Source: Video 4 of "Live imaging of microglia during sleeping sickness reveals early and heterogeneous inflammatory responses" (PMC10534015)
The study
The authors implant a cranial window over the somatosensory cortex of CX3CR1-GFP/+ mice, inject Trypanosoma brucei brucei (GVR/35-mCherry) intraperitoneally, and image the same mice repeatedly for up to 30 days by two-photon microscopy, following microglia, parasites and the meninges.

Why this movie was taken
To record cells in the meningeal space of a living, lightly anaesthetised infected mouse 21 days post inoculation (dpi), 48 µm below the dura mater. Green is EGFP from the Cx3cr1 locus, expressed in immune cells such as macrophages and microglia. Red is presumably the channel for mCherry parasites; the caption does not say. Single view after a title card; 60 frames, 1.12 s per frame, about 68 s in total. Scale bar 10 µm. The file has more frames than the recording, so images are repeated or held.

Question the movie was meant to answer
What do the GFP-positive cells in this part of the meninges do over about a minute, in position, shape and relation to their surroundings?

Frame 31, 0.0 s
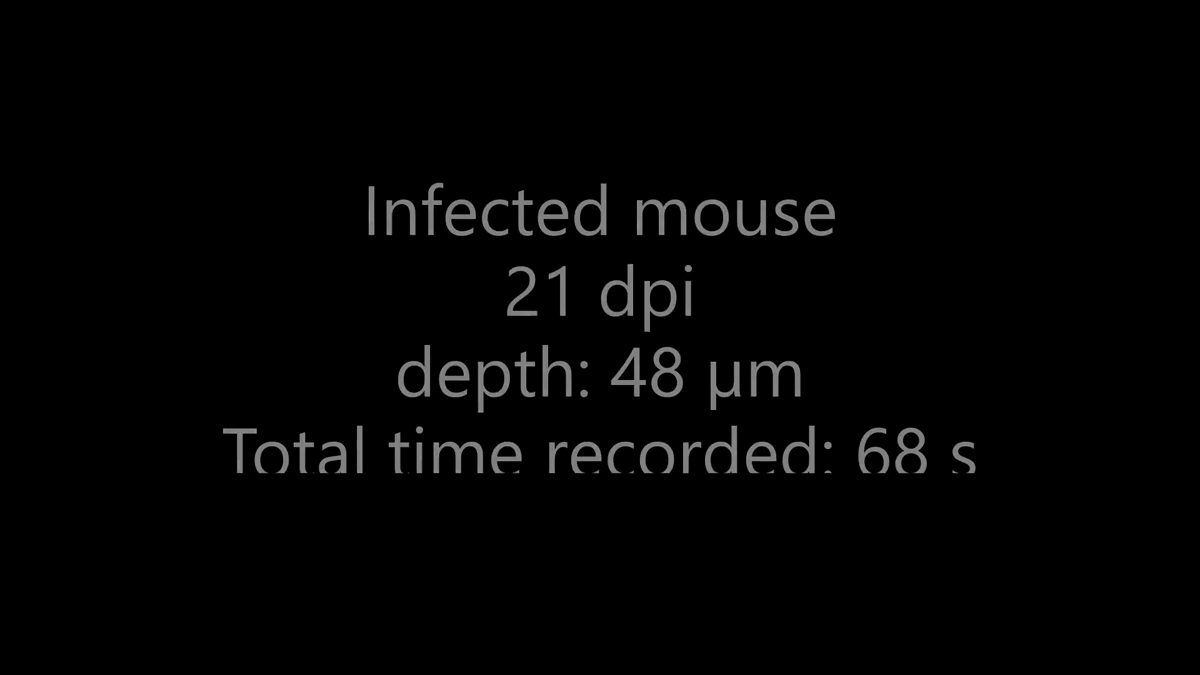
The system is the meninges over the somatosensory cortex of a living mouse three weeks into infection with Trypanosoma brucei. The meninges are thin connective-tissue layers, dura, arachnoid and pia, carrying blood vessels, collagen and cerebrospinal fluid. Immune cells live among them: in healthy mice, macrophages sit in the dura and along pial vessels, sampling their surroundings with little net movement, while monocytes patrol inside vessels. Many of these cells use CX3CR1, the fractalkine receptor, so EGFP from its locus marks macrophages, monocytes, some dendritic and T cells, and the microglia of the brain below. EGFP alone therefore cannot say which type a cell is.

Trypanosomes are extracellular, flagellated swimmers. In other rodent work they accumulate in the meninges, and leukocytes are recruited there as infection proceeds. The mCherry parasites, if present here, should move within seconds, whereas a crawling leukocyte covers only several micrometres a minute. A 68 s recording can thus catch shape changes and short displacements, and separate active crawling from carriage by blood or fluid flow.

The tissue is not yet visible: this frame is only the title card, confirming an infected animal at 21 dpi and 48 µm depth. The cells' state cannot yet be judged.

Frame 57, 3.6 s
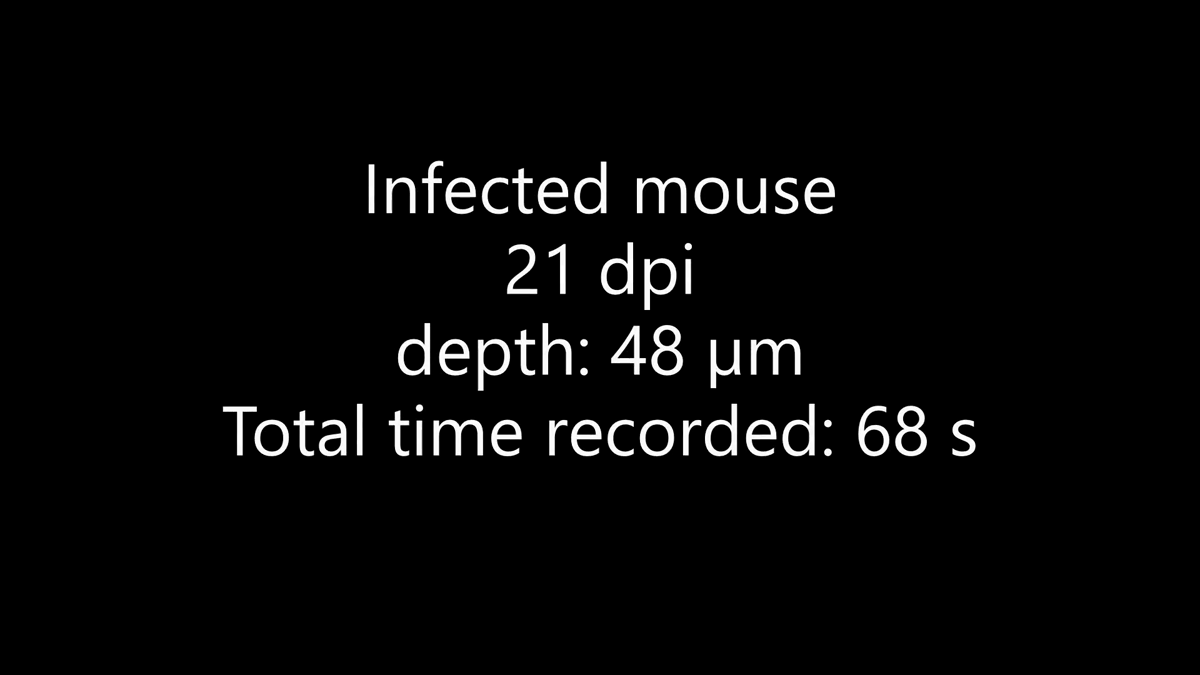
The meningeal cells are still out of sight: through 3.6 s the movie shows only its title card, so nothing can yet be said about how the EGFP-positive cells sit, move or respond, and none of the 68 s of recorded tissue time has passed.

The card's depth does shape what to expect. At 48 µm below the dura, the focal plane probably lies in or near the leptomeninges and subarachnoid space, though in an infected animal swelling or cell infiltration could shift these layers. EGFP-positive cells there could be resident macrophages, which should hold their place, or recruited monocytes and T cells, which may crawl. Branched, evenly spaced cells would instead suggest that the plane has reached cortical microglia.

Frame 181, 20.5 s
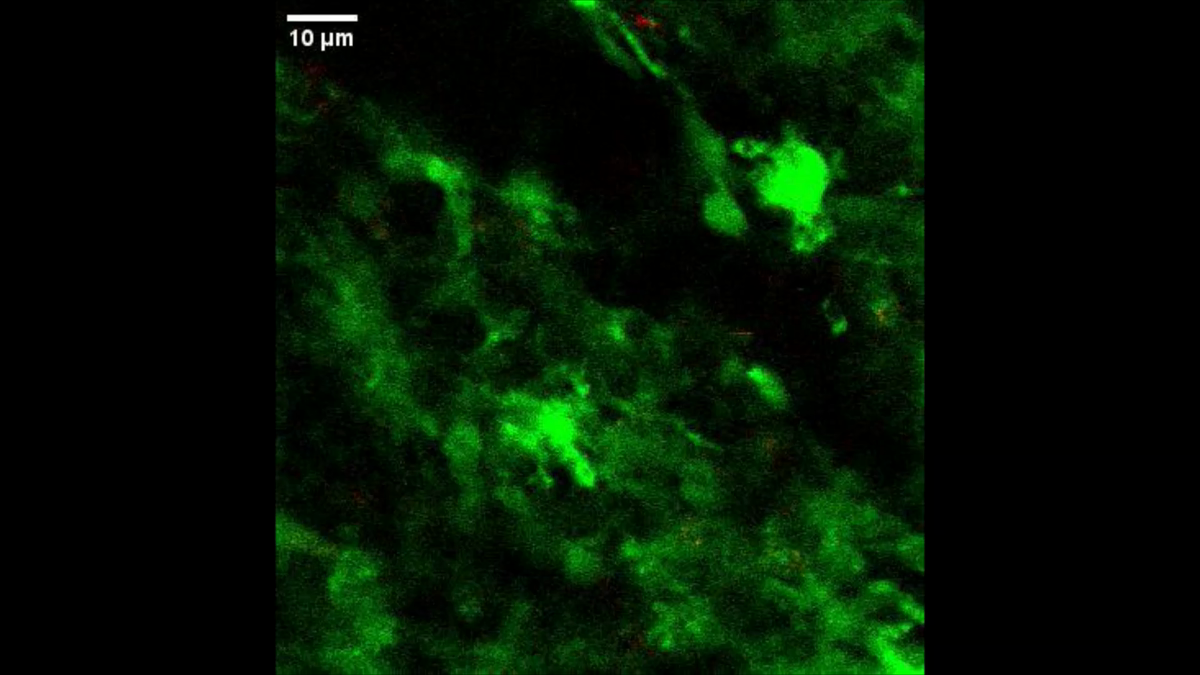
EGFP-positive cells crowd this part of the meninges in several forms, which fits an inflamed tissue holding a mixed population, although shape alone cannot identify them. One intensely labelled cell, with a body about 10 µm across, carries rounded, ring-like protrusions, probably ruffles or vacuoles of a macrophage engulfing fluid or debris. Another extends short, stubby processes within a dense mesh of dimmer EGFP. A fainter, elongated cell ends in a rounded tip beside the first. A much smaller, oblong cell, about 10 µm long and 4 µm wide, lies alone at the edge of a dark band and has the size of a leukocyte; one view cannot show whether either is moving.

None has the fine, evenly spread branches of cortical microglia, supporting a meningeal plane. The dark band between the cells could be a vessel or an unlabelled matrix or fluid space, and the round gaps in the mesh could be EGFP-negative cells or small vessels.

The presumed mCherry signal is limited to sparse flecks, with no recognisable trypanosome; noise or autofluorescence could explain them. A thin, curled EGFP-channel strand lies at the far edge of the band, and could be a cell process or a parasite.

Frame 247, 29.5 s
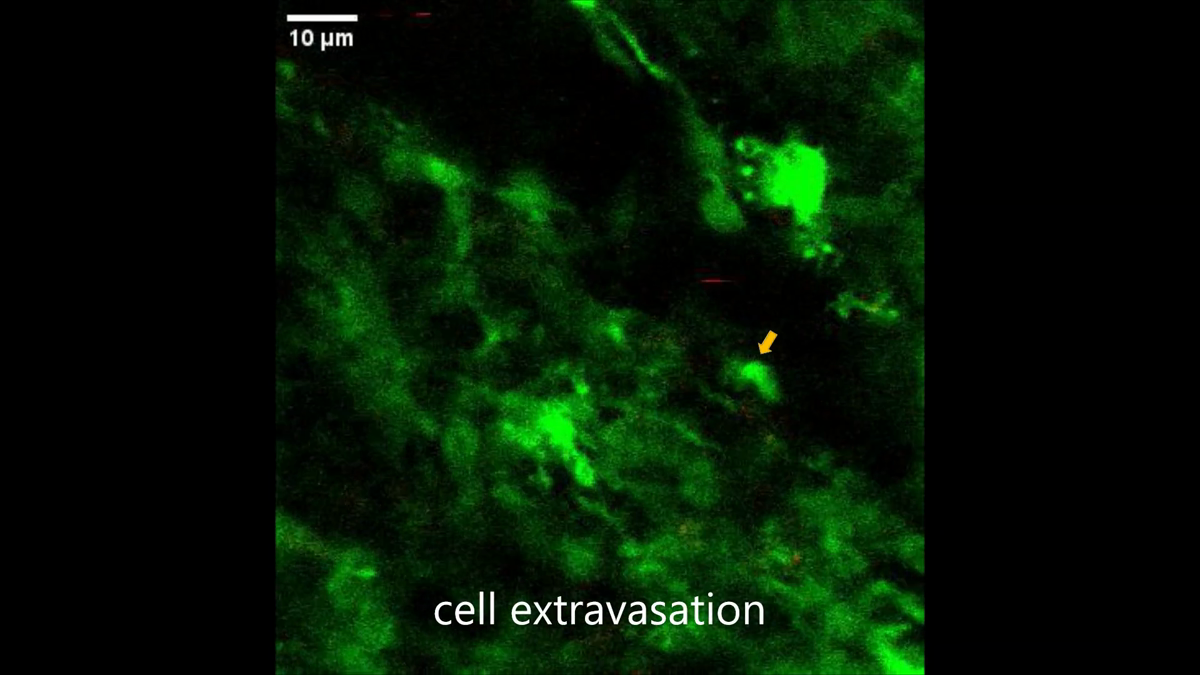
EGFP-positive leukocytes are meeting a vessel wall at two very different speeds. A bright cell appears at 27.2 s close beside the small cell at the edge of the dark band, then passes down the band in successive images, 8 to 11 µm at a time, and is a dim smear farther along by 29.5 s. With images recorded 1.12 s apart, that is about 8 µm/s, far below free blood flow but near the slow rolling of about 7 µm/s measured in LPS-inflamed mouse mesenteric vessels [PMC3919751]. The band is therefore probably a venule, with selectin bonds slowing the cell, although sluggish fluid flow could also carry it.

The authors mark the small cell as extravasating, meaning squeezing out through a vessel wall. It creeps only about 1 µm while its oblong body shortens from about 11 to 9 µm and bends into a cap, with a dimmer part ahead on the tissue side. That fits an adherent cell reshaping by actin-driven contraction, but no wall is labelled and it has not been seen to cross one.

A flat mCherry-channel streak in the band at 29.5 s could be a parasite swept past in blood. The macrophage-like cell keeps its place while its margin changes, and the curling strand at the far edge becomes branched. The elongated neighbour stays put.

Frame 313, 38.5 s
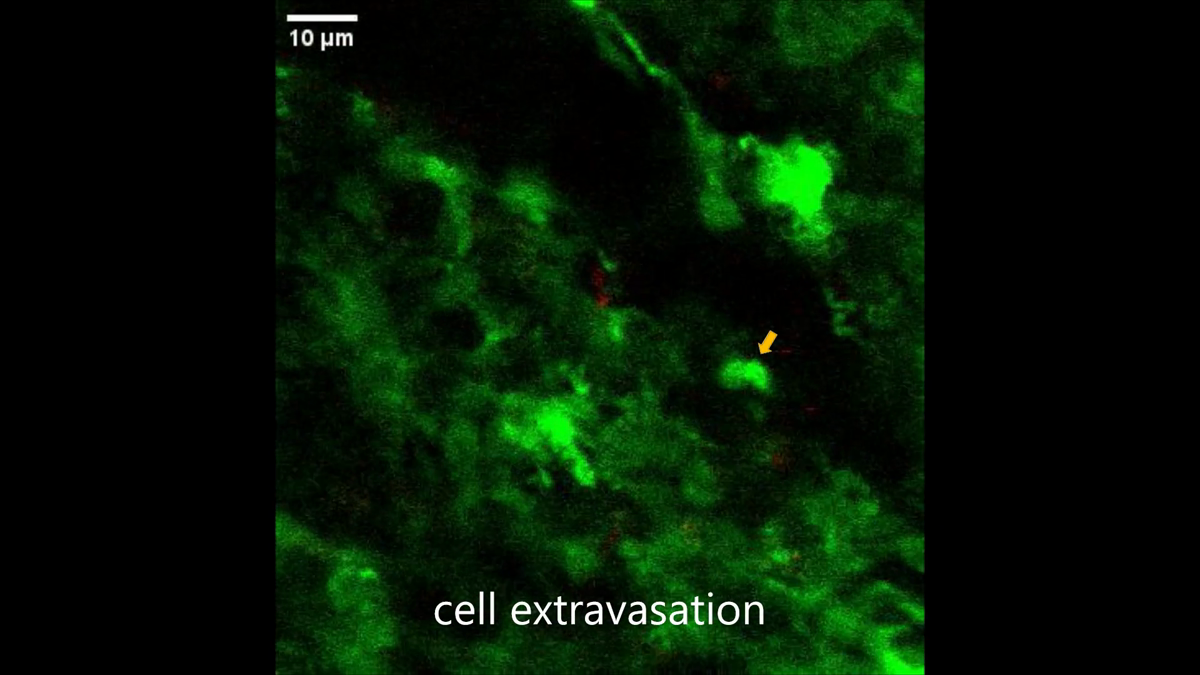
The leukocyte in the dark band keeps travelling along its tissue-side margin, slowing from about 5 to 8 µm/s to roughly 2 µm/s between 33.7 and 35.4 s, then moving faster until it fades near the edge of the view at 37.0 s. Such stop-and-go movement strengthens the reading of a cell rolling on venular endothelium by forming and breaking adhesive bonds, though no endothelium is labelled.

The arrowed leukocyte creeps in the same direction as the rolling cell, by about 1.2 µm, or 6 µm/min. The arm at its rear shortens and the formerly dim part ahead fills with EGFP, as in slow amoeboid crawling with actomyosin contraction. A thin tail at its leading side at 34.5 s may be a separate strand rather than its own process, because a similar strand lay free beside it one image earlier. Without a marked wall, crossing remains the authors' interpretation.

The macrophage-like cell stays put while its side protrusions reduce to one prominent ring. The curling strand across the band takes a new shape almost every image, faster than ordinary process growth; it may be a membrane tether swayed by flow or a parasite visible in the EGFP channel.

Presumed mCherry signal now forms patches several micrometres long at the tissue edge, reappearing a few micrometres away. Moving trypanosomes are plausible, though no flagellated shape is resolved.

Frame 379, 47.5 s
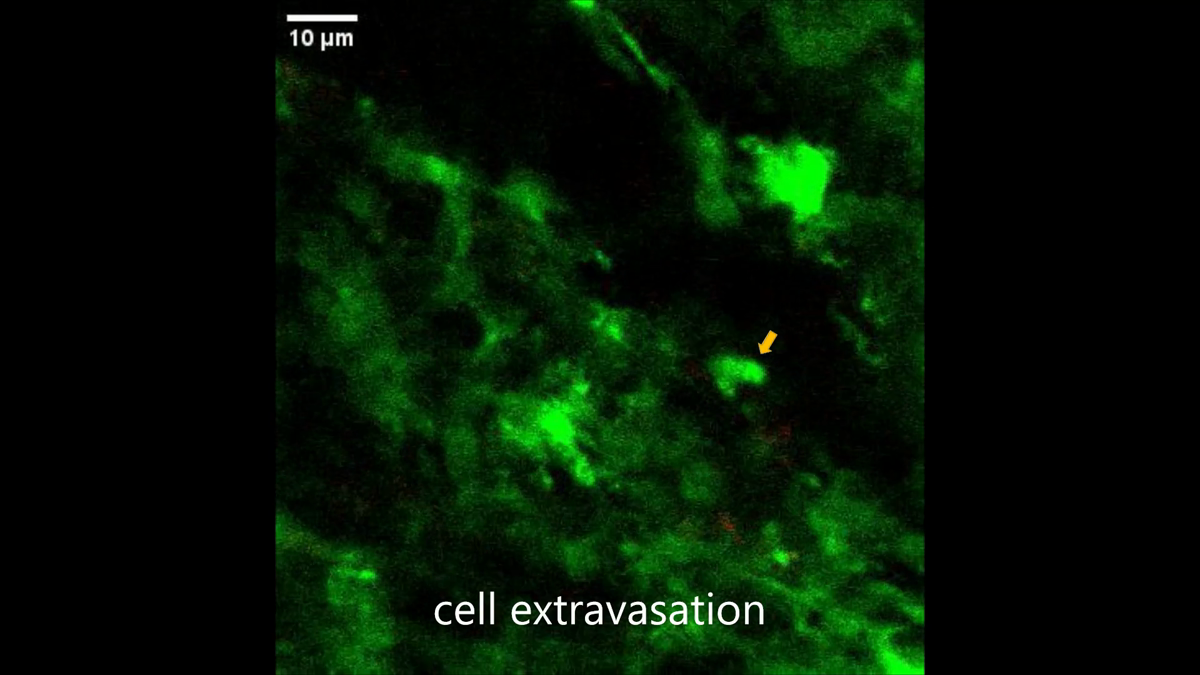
The arrowed leukocyte keeps creeping along the dark band at about 6 µm/min, unchanged from before, so it is adherent and crawling slowly rather than held at one point. Its body stays compact while the arm at its rear is drawn in, and its centre advances about 1.2 µm. Actin extension ahead with actomyosin contraction behind would explain this. The interval adds no direct evidence of crossing.

A lobe about 2 µm long hangs from its tissue-facing side at 47.5 s, but it is probably not a protrusion of this cell. Thin curved strands lay in the space just below it from 43.6 s and changed form in every image up to 46.8 s, so the lobe is more likely one of them touching or overlapping the cell. A true brief protrusion cannot be excluded.

The macrophage-like cell keeps its place while small beads and folds come and go at its margin. Membrane turnover could cause these, but so could passing strands.

Presumed mCherry patches recur within a few micrometres at the tissue edge until about 46.8 s, and others appear below the arrowed cell, fitting trypanosomes writhing in a confined space beside the vessel rather than being swept away. A patch also lies beside an EGFP-channel strand at 43.0 s, but this does not settle whether the strands are parasites or membrane tethers.

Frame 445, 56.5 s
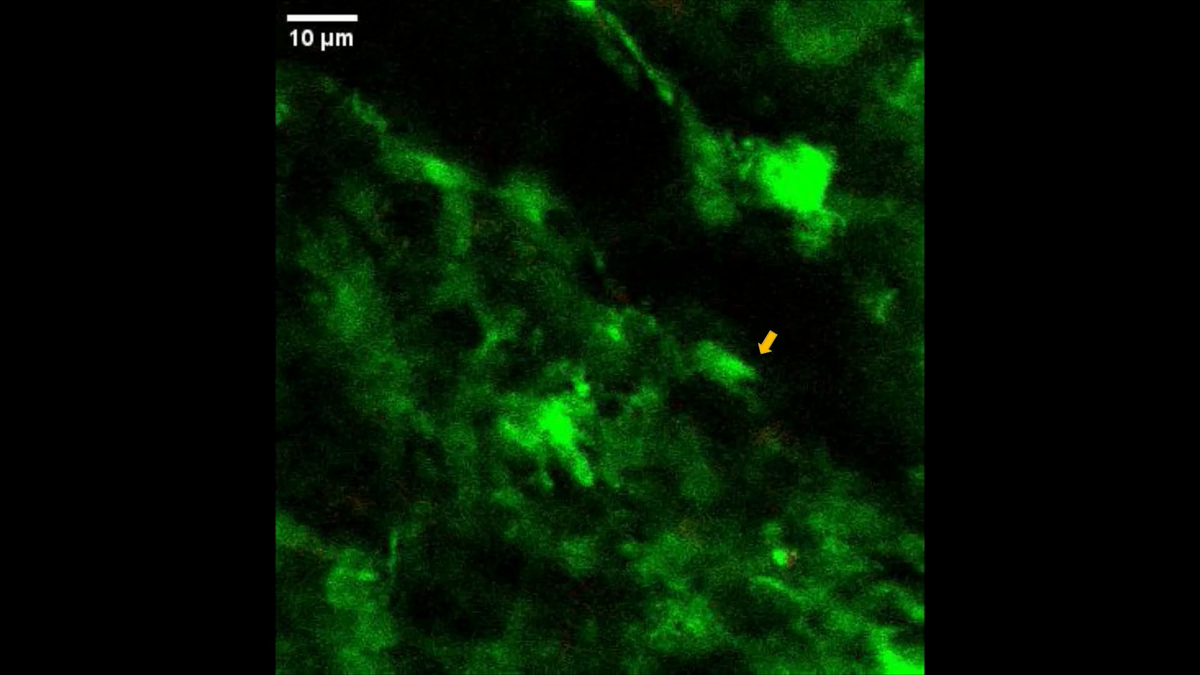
The arrowed leukocyte has doubled its pace, crawling about 2.5 µm, or 12 µm/min, as its compact body stretches into a spindle. That matches the roughly 12 µm/min of monocytes patrolling along microvessel walls [PMC5742122] and the mean of T cells in infected mouse meninges [PMC4400075], so speed alone cannot say which side of the wall it is on. Most of the step runs along the dark band, with only about 1 µm toward the tissue, so it gives little support to exit through the wall. The cell also dims, so it may be tilting or shifting in depth.

The lobe noted at 47.5 s is gone by 48.5 s, with a small strand left lying just below the cell. Thin, wavy EGFP-channel strands then appear briefly at several sites, below this cell at 53.5 s and against its leading end from 54.2 to 55.8 s, where one briefly looks like a process of the cell. Such scattered, second-scale changes weaken my single-tether idea and favour motile trypanosomes. Presumed mCherry lies beside the strand across the band at 52.0 and 53.5 s, but most strands carry little mCherry signal, so their identity remains unproven.

The macrophage-like cell keeps its place while a rounded lobe enlarges on its lower margin, consistent with ruffling.

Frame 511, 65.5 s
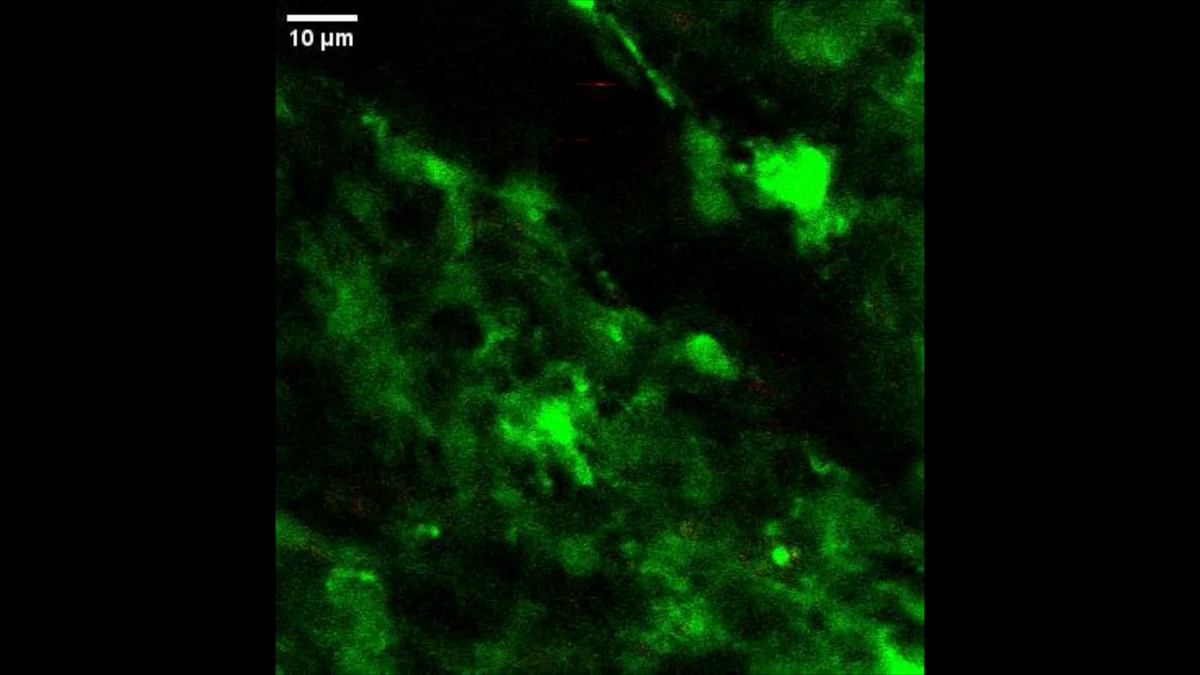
The arrowed leukocyte now moves as an amoeboid cell would, with a blunt front and a contracting rear. Its tapered end shortens first, between about 57 and 61 s, and its front extends mainly after that; by 65.5 s its centre has advanced nearly 3 µm, about 13 µm/min, with EGFP concentrated in the leading end. Actin probably pushes the front while myosin II squeezes the rear forward. Its signal stays low until about 61 s and then partly returns, so a small shift in depth remains possible. This step again runs largely parallel to the band's edge, so crawling along a vessel wall fits as well as exit through it.

The wavy strands keep appearing for a second or two: one curves around the tissue side of this cell at 58.0 s, and a long one lies along the far edge of the band at 61.0 s, with presumed mCherry signal beside it inside the band. That strand has changed form by 65.5 s, again favouring motile trypanosomes. Flat mCherry-channel streaks inside the band at 65.5 s could be parasites swept past by flow during scanning. The macrophage-like cell stays in place, its lower lobe still reshaping.

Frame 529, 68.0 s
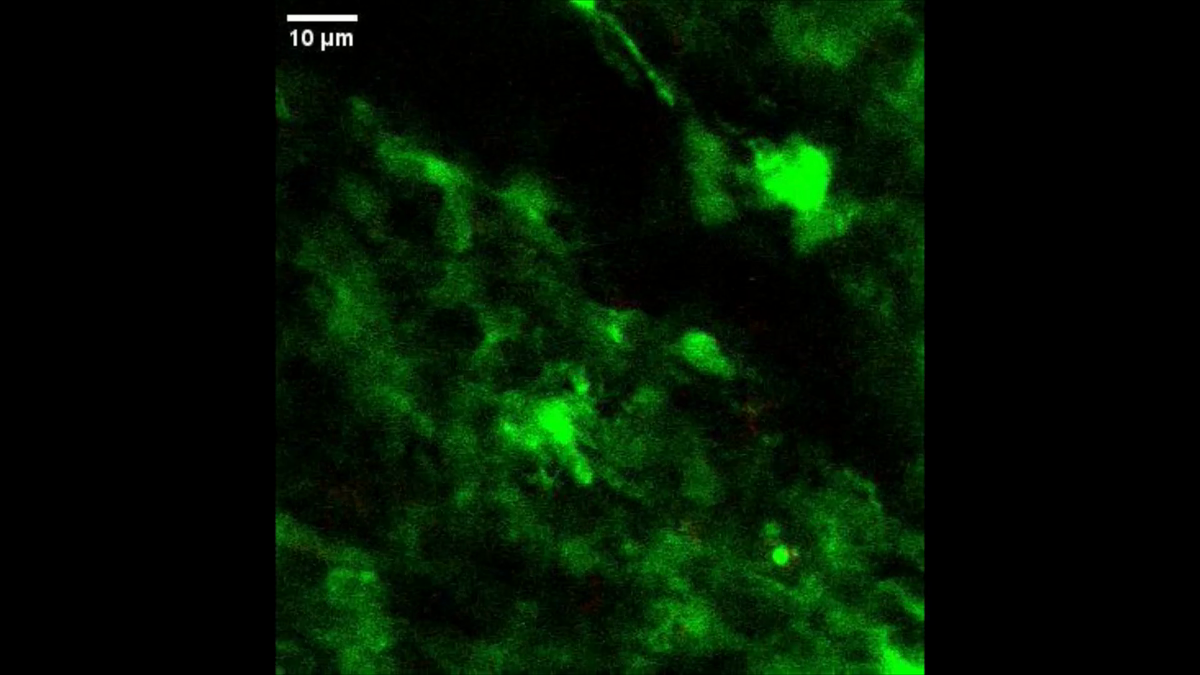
The arrowed leukocyte is still crawling slowly at the edge of the dark band while it reshapes. Its front broadens toward the tissue at 66.4 s while the tail rounds up, then the tail tapers again by 68.0 s, and its centre shifts by about 0.5 µm. These last images span only about 3 s, so this small step is close to its recent pace and does not show a pause; it fits the alternating protrusion and retraction of amoeboid movement. The recording ends with crawling and shape change shown, but no completed crossing of a vessel wall.

Presumed mCherry signal lingers just behind this cell, stretching to about 8 µm at 67.2 s and compacting by 68.0 s, where it partly overlaps EGFP-channel signal. This fits a trypanosome writhing in place, whereas a separate streak inside the band at 67.2 s is gone by the end, consistent with one carried past or swimming by. Along the tissue edge, a hooked strand shortens, then becomes a thin curve, again too fast for ordinary process growth.

The macrophage-like cell keeps its position as its margin continues to remodel.

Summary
Three weeks into infection, this meningeal plane holds settled EGFP-positive cells on either side of a dark band that is probably a venule, with leukocytes moving along it. The macrophage-like cell keeps its place from 20.5 to 68.0 s (label time) while its margin remodels, and the cell with stubby processes barely changes.

Two leukocytes interact with the band. One travels down it from 27.2 to 37.0 s, covering about 70 µm at a mean of 5 µm/s and slowing to about 2 µm/s near the tissue side, as a slowly rolling cell would. The arrowed cell crawls about 9 µm over the recording in the same direction, at about 6 µm/min until 47.5 s and 12 to 13 µm/min until 65.5 s. It changes from oblong to cap, spindle and blunt-fronted; actin protrusion and myosin contraction would explain this.

Thin strands and presumed mCherry patches change within seconds, the patches mainly along the band's edges, consistent with motile trypanosomes outside the vessel. Flat mCherry-channel streaks in the band fit parasites carried in blood. No flagellated body is resolved.

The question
The movie answers this largely for behaviour: settled cells remodel their edges, one leukocyte crawls along the band, and another passes down it much faster. Images recorded 1.12 s apart are shown every 0.82 s, so label times run faster than tissue time.

The authors' label of extravasation is not demonstrated. No vessel wall is marked, the cell already lies at the band's edge when first seen, and its path is mostly parallel to that edge, with only about 1 to 3 µm toward the tissue. Its speed fits monocytes patrolling a vessel wall [PMC5742122] as well as T cells in infected meninges [PMC4400075]. One focal plane cannot exclude movement in depth, and EGFP does not identify the cell types.

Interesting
The rolling cell passes within several micrometres of the arrowed cell at 27.2 s. They may be two stages of recruitment, rolling and crawling; I am confident of the movements, less of the vessel. A plasma dye with a labelled endothelium and fast z-stacks would test this.

A round EGFP-positive body, about 2 µm wide, brightens steadily in place, from a dim spot at 20.5 s to intense at 68.0 s, beside weak mCherry-channel signal. It could be a fragment, a process tip or engulfed material coming into focus. Meanwhile the elongated cell's rounded tip fades to about half without moving away, so a slow focus shift may explain both; my confidence is low. Volume imaging with lysosome and cell-death markers would help.

Wavy strands in the EGFP channel change within a second or two. I moderately favour parasites, but not simple mCherry bleed-through: most strands carry little mCherry signal, and labelled parasites in a companion recording show little EGFP-channel signal. Autofluorescent or poorly labelled parasites, or host tethers moved by them, remain possible. Infecting mice without EGFP and imaging both channels faster would separate these.

